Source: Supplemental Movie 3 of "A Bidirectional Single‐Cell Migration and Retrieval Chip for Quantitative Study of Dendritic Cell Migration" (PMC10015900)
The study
The authors build a microfluidic chip in which single cells are held in a row of traps and can move to either side through narrow channels. They use it to film mature dendritic cells, derived from human blood monocytes, exposed to different chemoattractants and inhibitors.

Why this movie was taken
It is part of the comparison of chemoattractants, here 100 nM soluble CCL21, with no inhibitor. Cells are stained with CellTracker Red (red) and overlaid on transmitted light. The horizontal central channel (20 µm high) holds V-shaped traps; thin migration channels (about 160 µm long, 5 µm wide, 4 µm high in the standard chip) lead up to the reservoir labelled Medium and down to the reservoir labelled 100 nM CCL21. The chip is coated with human collagen I. Recording starts just after the chemoattractant is added; images every 5 min for 12 h (printed clock 0 to 720 min), 10× objective. No scale bar.

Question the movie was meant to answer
Do the dendritic cells move when CCL21 is on one side, and if so, when, in which direction and how far?

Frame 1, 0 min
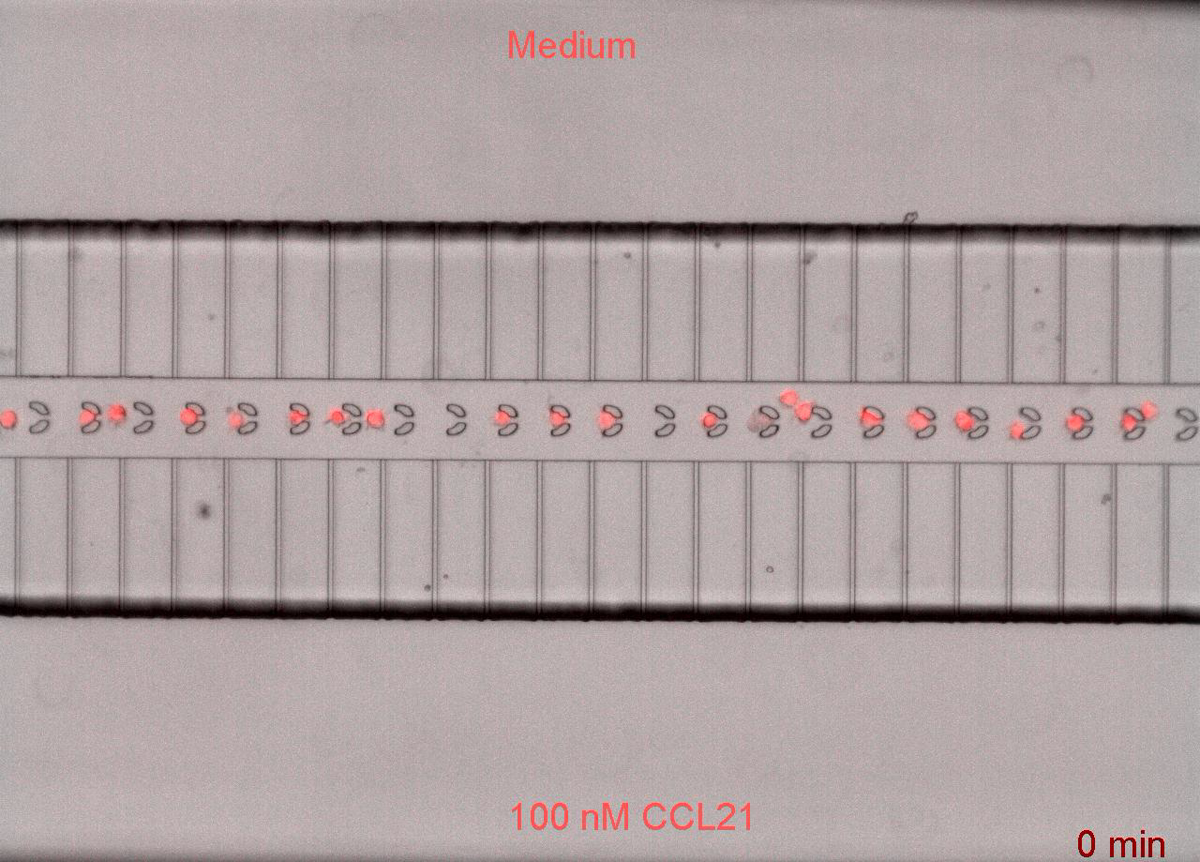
Mature dendritic cells, grown from human blood monocytes, are the migrating units here. In the body, maturation raises the receptor CCR7, which senses CCL21 made by lymphatic vessels and lymph-node stroma and so guides the cells to T cells. CCR7 signals through Gi proteins to polarise actin assembly at the front, while myosin II contraction helps pull the rear and the bulky nucleus through tight gaps. The chip offers each cell a choice between a narrow route toward CCL21 and an equivalent one toward plain medium, so it tests directional choice as well as motility. At 5 by 4 µm the channels are much narrower than these cells, so entry demands strong deformation, probably of the nucleus too.

At time zero the cells have not begun to migrate. About twenty CellTracker-labelled cells sit in the central channel, mostly singly at the traps, with a few loose or touching neighbours, and none occupies a channel on either side. Most are compact and roundish with no clear leading edge, as expected just after loading. One trapped cell is only faintly labelled, perhaps poorly stained or damaged. CCL21 itself is invisible; it has probably only begun diffusing toward the cells, so this is the baseline before a gradient forms.

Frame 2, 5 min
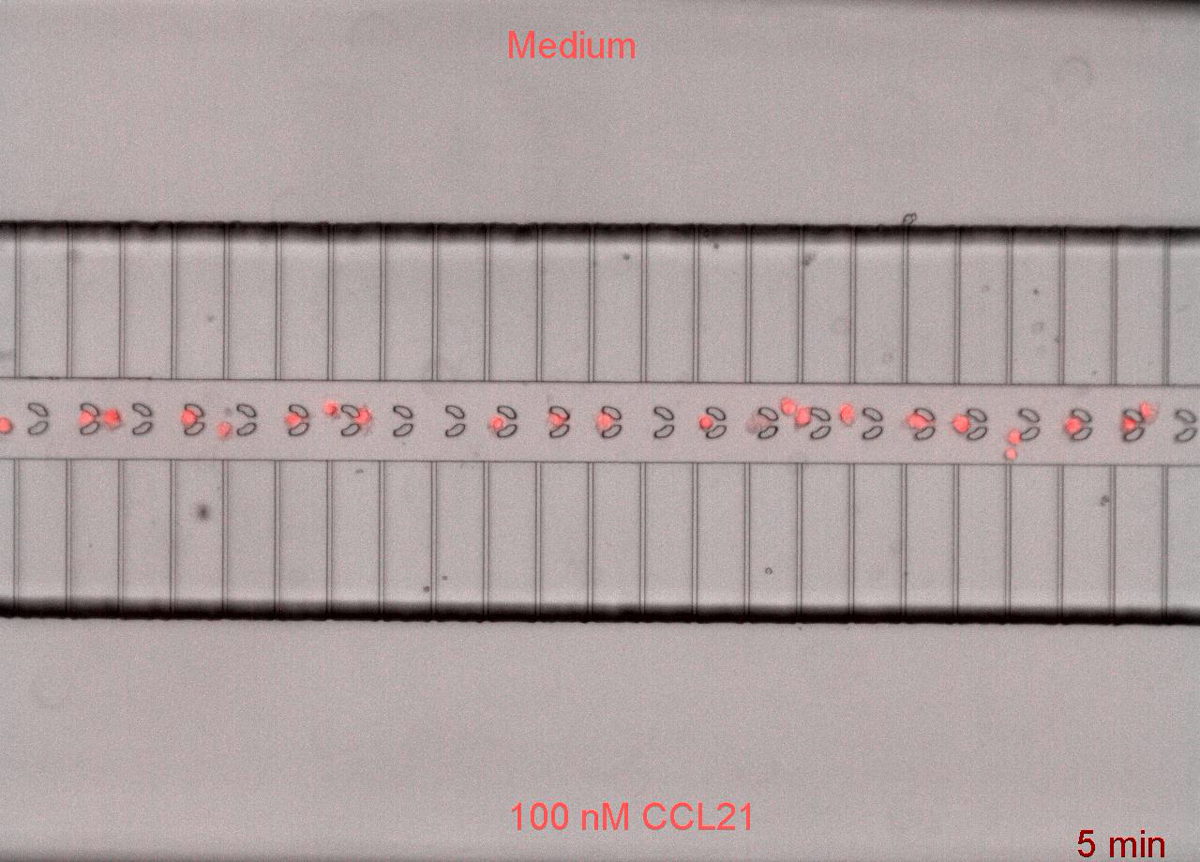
The dendritic cells are still in the central channel, and none has entered a migration channel on either side, so this interval shows repositioning rather than chemotaxis. Most stay seated in their traps and roundish. A few have shifted, including one that has left its pocket by about a cell diameter. Most of these shifts run along the channel in the same direction, out of the traps' open side, so weak residual flow after loading is a likelier cause than crawling, although early amoeboid movement cannot be excluded.

Sideways shifts are mixed: one loosened cell lies nearer the CCL21 side, another nearer medium. Where one cell was seen before, two now lie close together, the second near a CCL21-side entrance. It was probably hidden beneath its neighbour or carried in; division is unlikely in mature dendritic cells. CCL21 may be starting to reach the cells, but they show no shared directional response yet.

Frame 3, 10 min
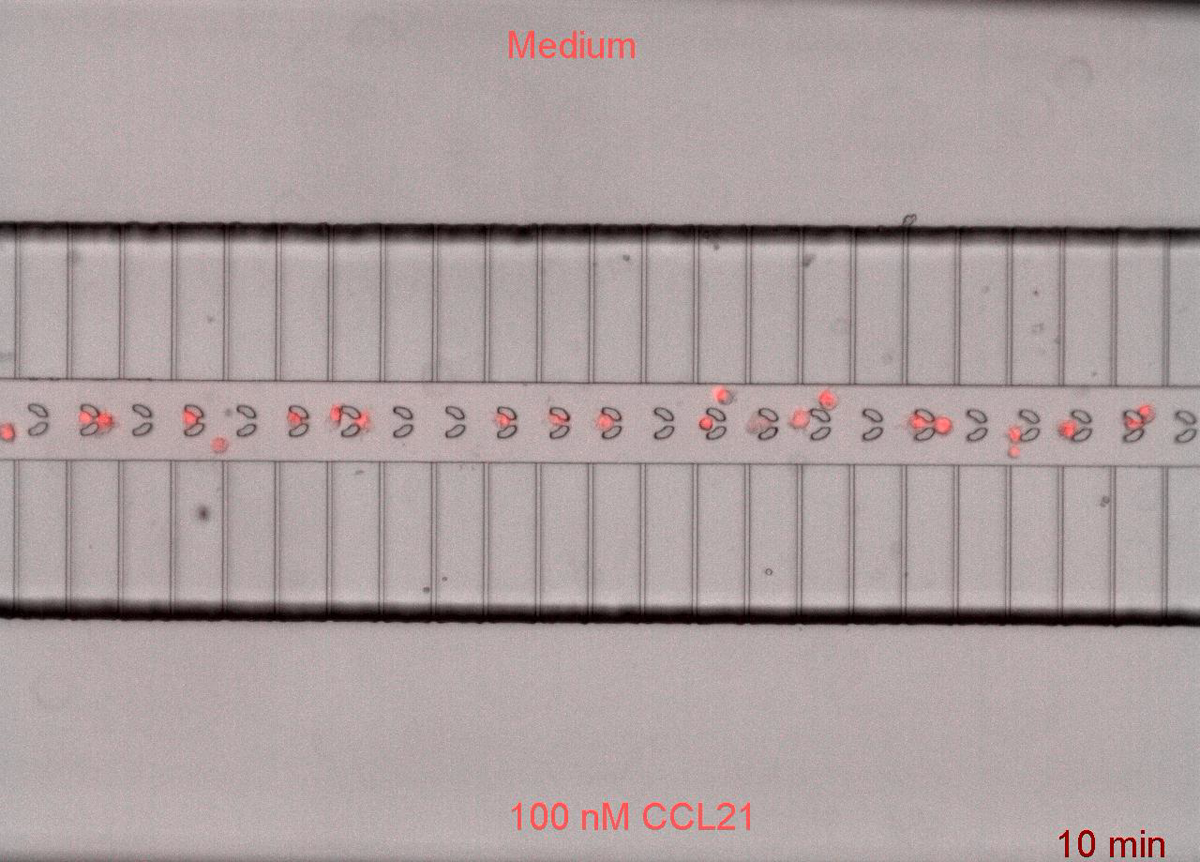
The dendritic cells are still in the central channel, with no front inside a migration channel on either side, so they show no chemotaxis yet. By diffusion alone, a chemokine as small as CCL21 could already have crossed the roughly 160 µm channels, although binding to collagen may slow it. CCR7 may therefore be starting to signal, but the cells remain roundish without a clear leading edge.

Firmly seated cells barely moved. The larger shifts were again among cells loosely held or outside traps. One left its pocket and stopped behind the neighbouring occupied trap, about 20 µm away. Another loose cell apparently travelled more than one trap spacing the same way, assuming it is the same cell, which is very fast for crawling and favours residual flow. Two loose cells now lie near the medium-side wall, while another has neared a CCL21-side entrance. These opposite shifts could include some exploratory crawling, but reveal no shared directional preference.

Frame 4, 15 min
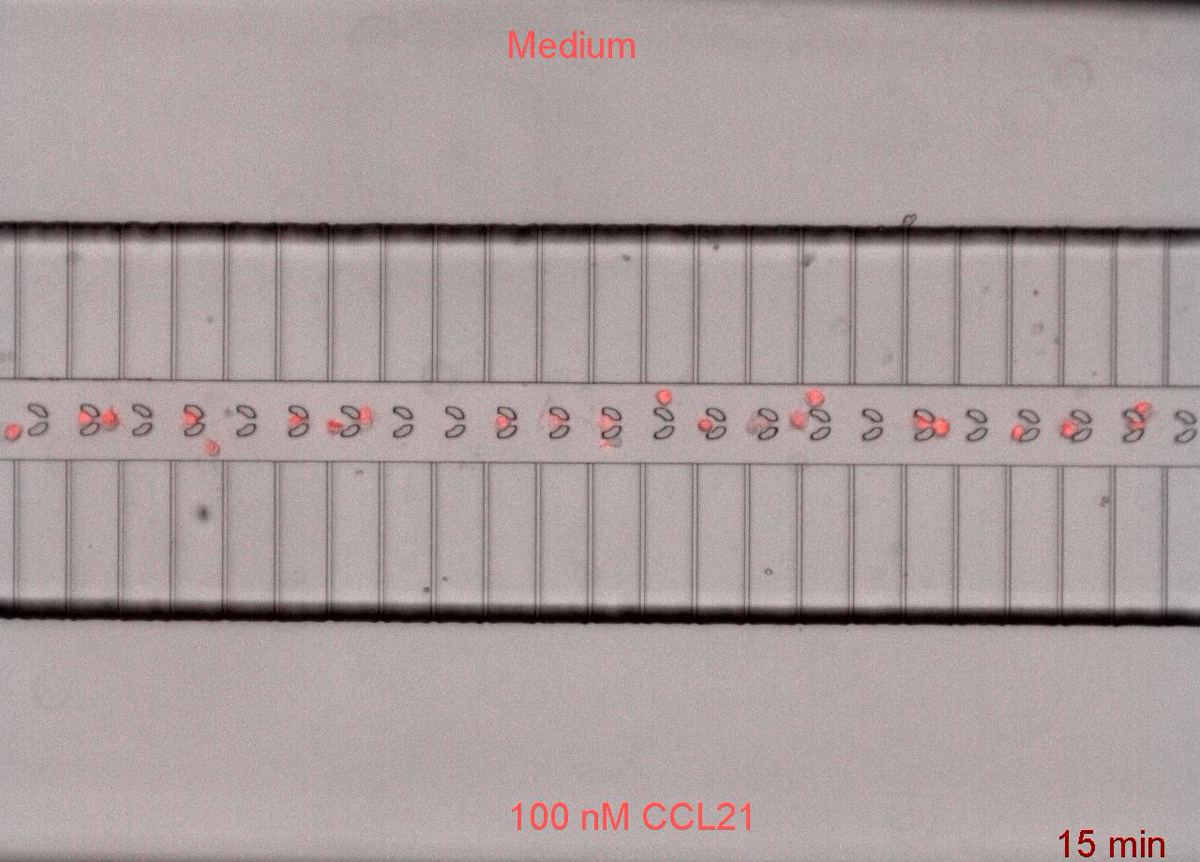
The dendritic cells are still repositioning inside the central channel. None has pushed a front into a migration channel, so neither side has been chosen. Most seated cells held their places. The largest shift was a loose cell near the medium-side wall, which, if it is the same cell, travelled slightly more than one trap spacing (roughly 65 µm) along the channel, staying round. That is fast for crawling and again favours residual drift.

Drift alone no longer explains everything, because a few unseated cells shifted slightly the opposite way. At one trap mouth, an irregularly shaped cell moved from the medium-facing to the CCL21-facing side, perhaps an early sign of actin-driven probing, but one small move is not chemotaxis. A second labelled body now lies on the CCL21-facing side of a trap where one cell was seen; it may have arrived by drift or emerged from beneath its neighbour. Conversely, two touching cells elsewhere now appear as one, probably overlapping, though one may have left.

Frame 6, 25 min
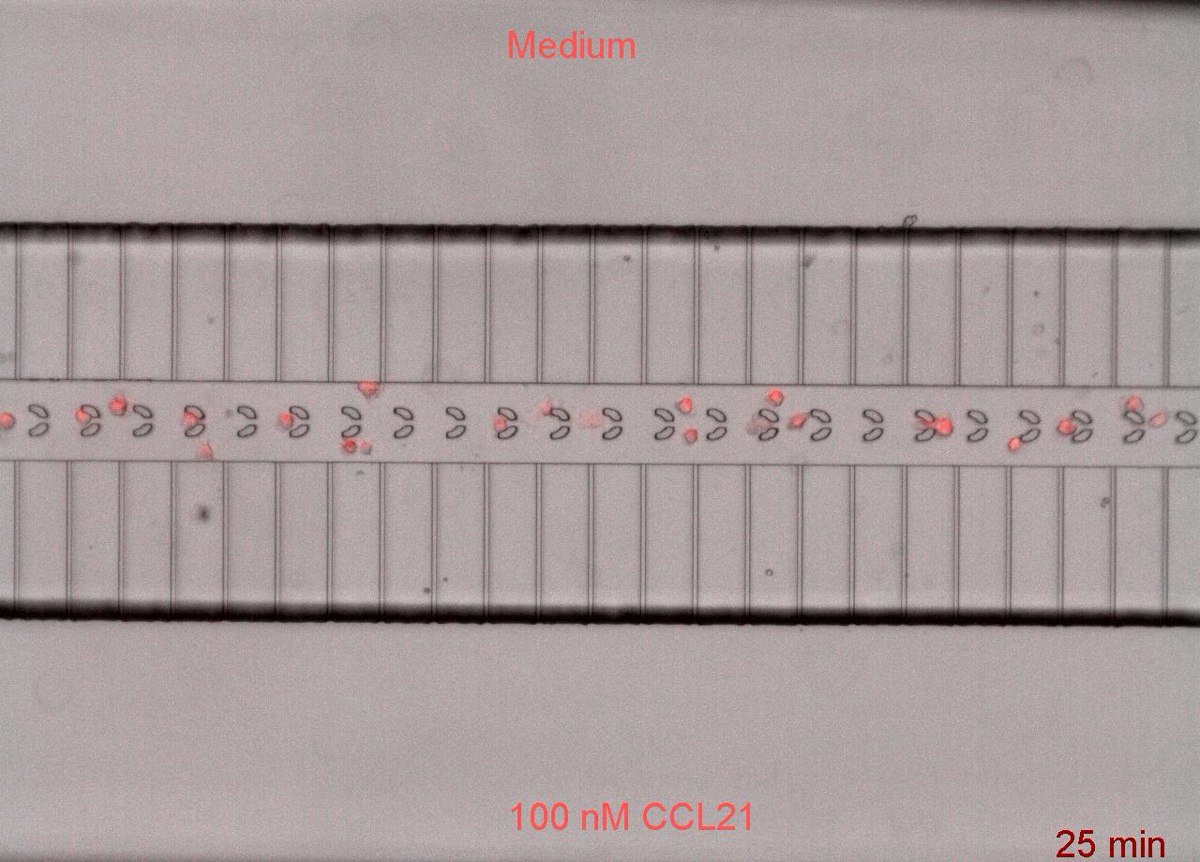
The dendritic cells now look motile: several unseated ones move in different directions, which residual flow alone would not readily produce. Two neighbours separated by a few traps move oppositely along the channel between 15 and 25 min, one by about 40 µm and the other by about 25 µm, so at about 2–4 µm/min, a plausible crawling speed for these cells. Several are also more angular or drawn out, consistent with actin-driven fronts and myosin-driven contraction, though neither is labelled.

The moves across the channel are still mixed. One cell leaves its trap's rear for the medium-side wall, about 30 µm away, while a cell from the mouth of the same trap shifts about 20 µm toward CCL21. Another elongates close to a CCL21-side entrance. None has entered either side, so this looks like exploration, possibly CCR7-stimulated motility without clear steering. The second body reported at one trap at 15 min is no longer separate, so it may have been part of its neighbour.

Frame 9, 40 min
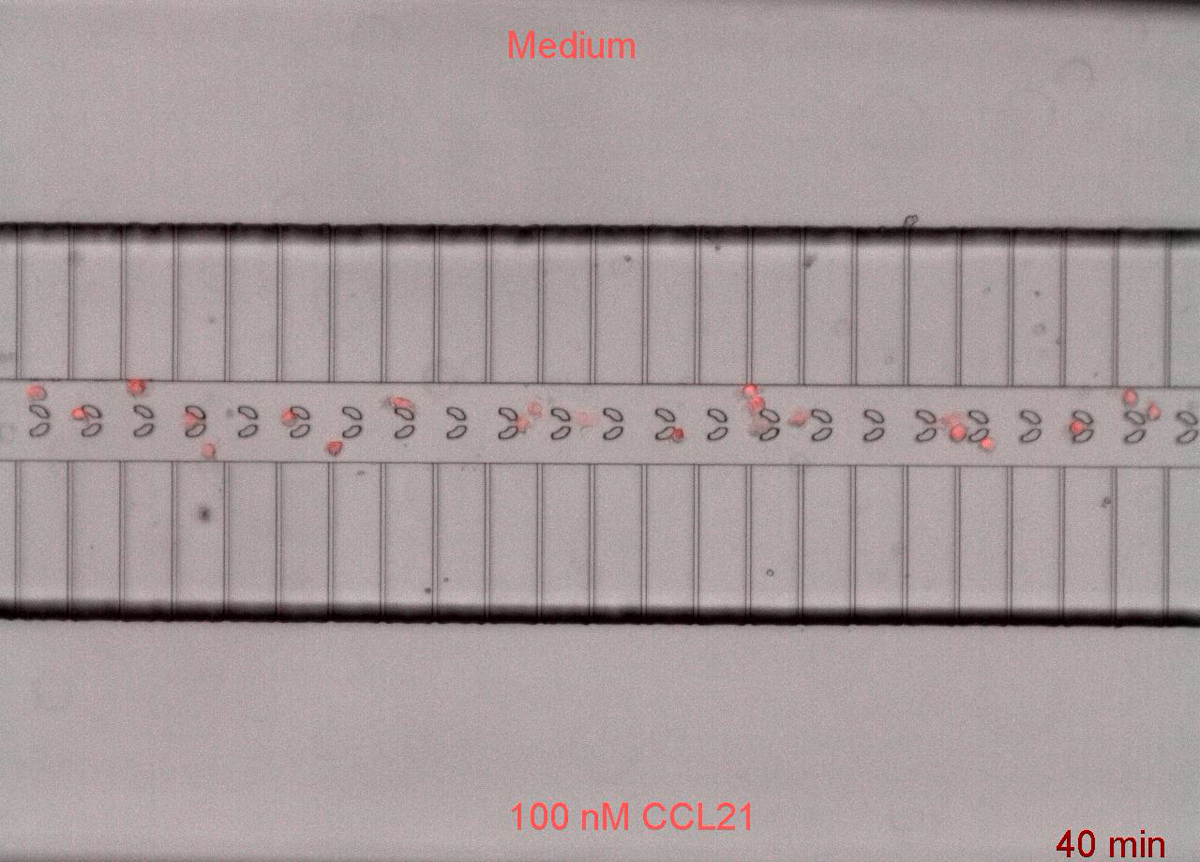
The dendritic cells are now crawling more persistently, but still inside the central channel and without a shared heading. The clearest traveller covers about 70 µm between 25 and 40 min, at 4–5 µm/min, moving steadily along the channel and then following the medium-side wall to a channel mouth, where it touches another cell. Two others also reach or approach that wall.

Another cell goes to the CCL21-side wall, crawls along it past the trap openings in the opposite direction, then turns back toward a trap. One cell near a CCL21-side entrance jitters back and forth, and another leaves the medium-side wall. These opposed paths and reversals make bulk flow an unlikely main driver and suggest actomyosin-driven searching.

No cell body is seen inside a migration channel, so reaching a wall is not yet commitment. CCL21 may be raising motility through CCR7, but mature dendritic cells also crawl spontaneously; its gradient may still be too weak here to steer them.

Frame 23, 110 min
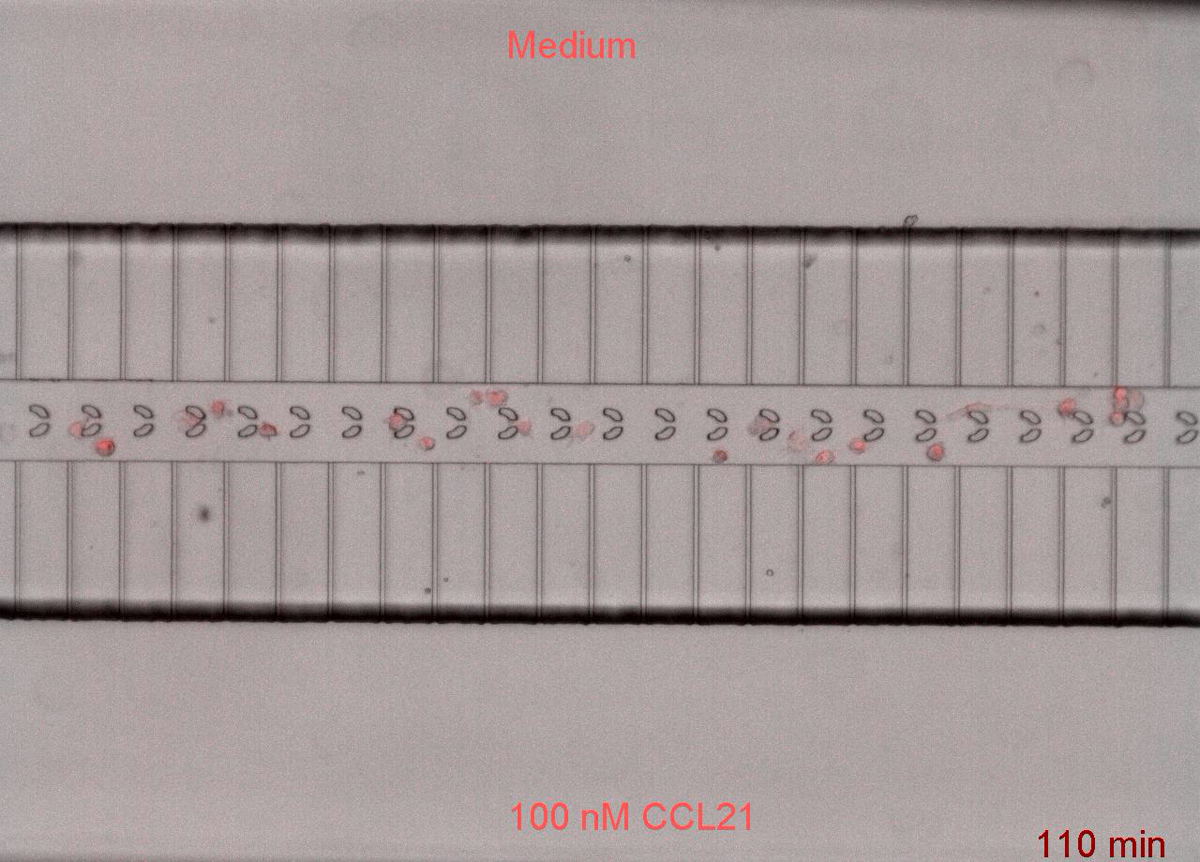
The dendritic cells keep searching the central channel, but 110 min into the recording none has a body in a migration channel. Being exposed to CCL21 has not yet produced commitment. Cells at walls often turn back: one reaches the CCL21-side wall by 50 min and is back among cells near a trap by 65 min. Another waits beside a medium-side entrance until about 85 min, then is gone from it without appearing inside.

Adhesions and traps hold cells less firmly now. One cluster breaks up after 85 min: a faint cell stretches to roughly 80 µm including a thin tail, probably with its rear still attached, along the medium side, while a brighter one moves toward CCL21. One faint trapped cell never moves and may be damaged.

More cells now lie near the CCL21 side, but a similar number sit near medium, three of them grouped at one entrance. Narrow channels probably fill the wider centre slowly and leave the steepest gradient inside themselves, so CCR7 may stimulate crawling here with little steering.

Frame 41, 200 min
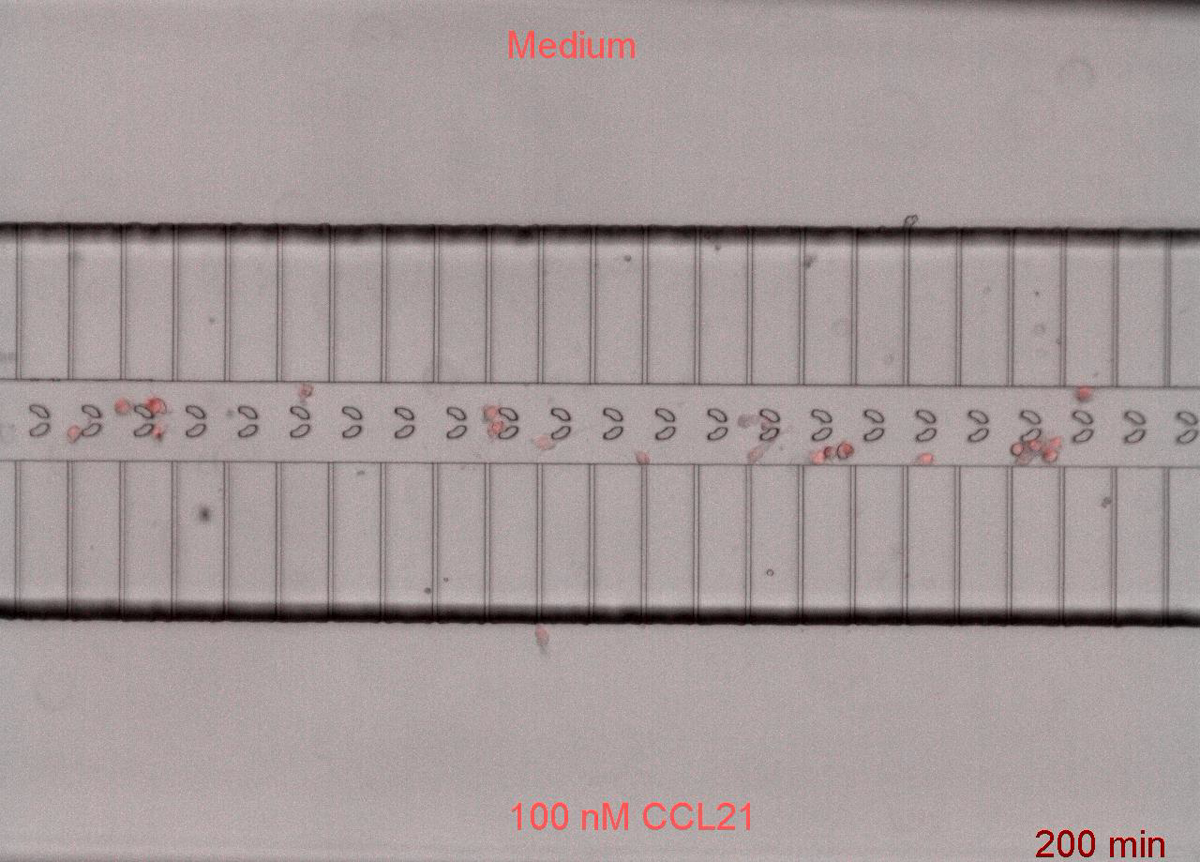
The first dendritic cell has now chosen a side and migrated to CCL21, with its passage visible. A faint cell holds a CCL21-side entrance from about 125 min and threads a thin process into the channel by 130 min. The process reaches roughly 70 µm by 145 min and about 130 µm by 155 min, while the body stays outside. The body then fills the first half at 160 min and the second half at 165 min, and is emerging by 170 min. It thus covers about 160 µm in 10–15 min, at roughly 10 µm/min, faster than most searching in the centre, and stays in the reservoir, drawn out at 200 min.

The slow step was bringing the body in, not extending the front. The nucleus probably sets that delay, although in other work mouse mature dendritic cells readily pass gaps 4 µm wide (PMC6474329). Once inside, the walls keep actomyosin force on one axis, while CCR7 may read a steeper gradient.

The others still explore, but more now lie along the CCL21-side wall than the medium-side wall, including a group that crosses after 170 min. Another, stretched from a trap to a CCL21-side entrance, probably sends a very faint process about 100 µm into that channel by 195 min. No such process enters the medium channels, so steering looks likelier, but one crossing cannot prove it.

